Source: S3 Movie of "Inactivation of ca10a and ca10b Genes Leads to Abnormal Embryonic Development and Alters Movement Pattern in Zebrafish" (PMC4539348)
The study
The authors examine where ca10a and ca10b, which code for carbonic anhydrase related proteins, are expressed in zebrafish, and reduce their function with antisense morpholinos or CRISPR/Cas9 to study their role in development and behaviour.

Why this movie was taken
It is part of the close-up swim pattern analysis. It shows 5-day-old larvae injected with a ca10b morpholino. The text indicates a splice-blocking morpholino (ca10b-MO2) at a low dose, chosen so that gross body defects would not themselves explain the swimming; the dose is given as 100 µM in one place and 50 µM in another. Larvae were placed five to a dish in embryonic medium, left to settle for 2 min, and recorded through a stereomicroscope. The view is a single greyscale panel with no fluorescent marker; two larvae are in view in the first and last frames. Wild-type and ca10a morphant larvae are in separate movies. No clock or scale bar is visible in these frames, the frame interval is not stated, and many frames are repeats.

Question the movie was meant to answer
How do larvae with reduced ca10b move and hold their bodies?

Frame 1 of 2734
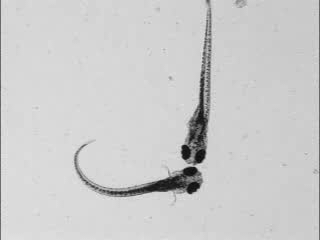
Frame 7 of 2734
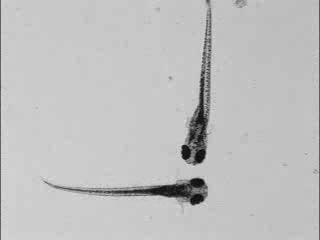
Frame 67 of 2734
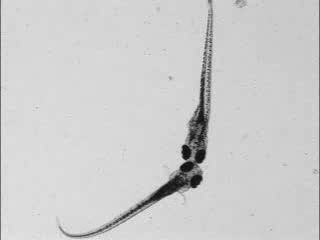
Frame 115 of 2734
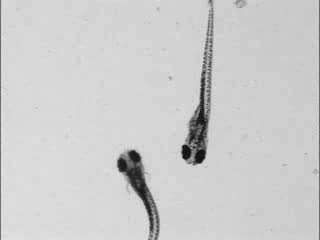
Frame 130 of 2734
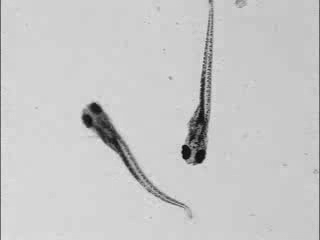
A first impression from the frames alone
Both morphants appear to rest tilted, belly pigment lies on opposite flanks in the two animals, and no inflated swim bladder is evident. Seen: the resting swimmer's dark belly and trunk pigment lies toward its left. The neighbour's gut bulge and dark stripe lie toward its right. Neither shows a dark, rounded bulge behind the head, which my earlier comparison found plain in the wild-type and ca10a movies. Established: larvae of this age normally use gas in the swim bladder for lift, and one without gas tends to sink. Inference: low lift plus passive toppling onto the dish could explain opposite tilts better than an inherited one-sided pigment pattern. Part of the apparent swimming phenotype could then be secondary to failed bladder inflation instead of a fault in the motor circuit. Caution: both offsets point to the same side of the view, so a slightly oblique stereomicroscope light path could create or exaggerate them.

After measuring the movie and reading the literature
Fish lacking ca10b may lack swim bladder gas
In the movie used to show poor balance in young zebrafish with reduced ca10b, neither of the two fish shows the dark rounded gas bladder seen by eye in normal and ca10a-reduced fish, so lost lift might add to the movement problem, but the measurement is sound in only one of the two and their sideways tilt is not clearly greater than in a normal fish.

No side view, depth, gas score or control-morpholino movie exists here, so whether a missing bladder changes swimming is untested. What can be tested is whether the capsule and the tilt are visible.

Zebrafish larvae normally fill the swim bladder with air before five days (established knowledge), and from above it appears as a dark rounded capsule. By eye, 2 of 2 ca10b larvae lack it, while at least 2 wild-type larvae and 1 ca10a larva have it. The measurement is valid in one ca10b animal: the swimmer's very-dark width gains 0.75 px from waist to bulge, against 2.42 px in wild type and 2.67 px in ca10a, without overlap of the 5-95% ranges. Three measurements go the other way. The neighbour's profile rises and falls like a bladder (6.8>11.1>5.6 px), which I read as a pale belly before a dark wedge. Very-dark width at the bladder position and the outline ratio do not separate swimmer from ca10a.

The tilt is uncertain. Raw offsets are +0.085 and -0.110 of half body width, and wild type carries +0.06 to +0.10 at nearly all headings, so the swimmer is not unusual and the neighbour is only slightly so. After fitting a shared oblique light path, however, the morphants exceed the others (-0.175 and +0.088, against +0.031 and -0.016). That fit needs an unchanged set-up. View alone predicts the wrong sign for both resting morphants, but explains half of the variance overall.

The best explanation is failed inflation in these two larvae, at about 0.5 for both. Its cause is open. Toxicity or delay is the leading candidate: Table 6 scores 1.3% normal at 100 µM and 61% at 50 µM. Weak surfacing, a role in the bladder (high adult expression), and missing otolith sacs as a separate balance fault all remain.

The paper reports balance difficulty, calls movie-dose larvae free of visible defects, and reads the movement as a coordination fault. It mentions an absent bladder for high-dose ca10a morphants. The nearest opened paper is the same laboratory's ca6 study, where deflated bladders accompanied a median of 0.00 cm swum. What is left as new is small: an unreported missing capsule in two low-dose ca10b larvae, and a reason to score bladder gas before calling the swimming defect neural.

A decisive check is side-view scoring of bladder, otoliths and depth in morphants and control siblings, with swimming compared only at equal inflation.

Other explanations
1. General delay or morpholino toxicity leaving the bladder uninflated (about 0.45 as the cause, if it is uninflated). For: at 100 µM ca10b-MO2 Table 6 scores 1.3% normal, at 50 µM 61%; many morphants retain yolk. Against: these two larvae are straight and well pigmented.
2. Primary motor or brain fault, so larvae do not surface to gulp air (about 0.25). For: dying cells in the ca10b head; inflation needs surfacing (abstract). Against: the swimmer bends strongly and travels.
3. Gene-specific role in the bladder (about 0.2). For: adult expression. Against: no larval localisation, no bladder rescue score.
4. Inner-ear fault: absent otolith sacs reported for ca10b-MO2 could upset balance with or without a bladder fault; otoliths are not resolved here.
5. Oblique view as the main cause of the morphant offsets (about 0.2). Against: wrong sign for both resting morphants. For: it explains half of the offset variance across movies, and a different set-up in S3 cannot be excluded.
6. Bladder present but hidden by pigment or roll (about 0.25 swimmer, 0.45 neighbour). For the neighbour: bladder-like profile.
7. Fixed pigment asymmetry: against it, the swimmer's offset changed after frame 46, though heading and bend changed too.

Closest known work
Nearest: PMC5723433 (opened, passages read), same lab: ca6 morphants with underdeveloped or deflated bladder at 4 dpf, poor floating, stationary at the bottom, median 0.00 cm swum. Same: knockdown of a carbonic anhydrase family gene, missing bladder, immobility. Different: gene, and bladder recovery by 5 dpf. Left as new: only an unreported missing capsule in two low-dose ca10b larvae.
PMC9032886 (opened, passages): review; absent bladder in ca8 and ca10a morphants, under- or overinflated in ca2 mutants; for ca10b otolith loss, not bladder loss.
PMC12534234 (opened, passages): review; ca10a/ca10b expression in swim bladder and motor defects; no ca10b bladder defect in passages found.
PMC10006170 (opened, passages): larvae with the bladder surgically deflated cannot recover from roll tilt.
PMC10281257 (abstract only): larvae inflate by surfacing.

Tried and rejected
Outline width as a bladder score: failed, ca10a with an obvious bladder equals the swimmer. Very-dark width at one position: failed, swimmer equals ca10a. Waist-to-bulge gain in the neighbour: judged invalid, but it went against the reading. Rear drop of the dark band: unavailable for wild type, where the calculation failed. Eye-area ratio for roll: no separation. Oblique-view fit for the neighbour alone: unusable, it never changes heading. Shared oblique-view fit: wrong sign for morphants, yet half of the variance explained. Swimmer frames 71-106: no usable tracks. Search for the ca8 ataxia paper: original not found.

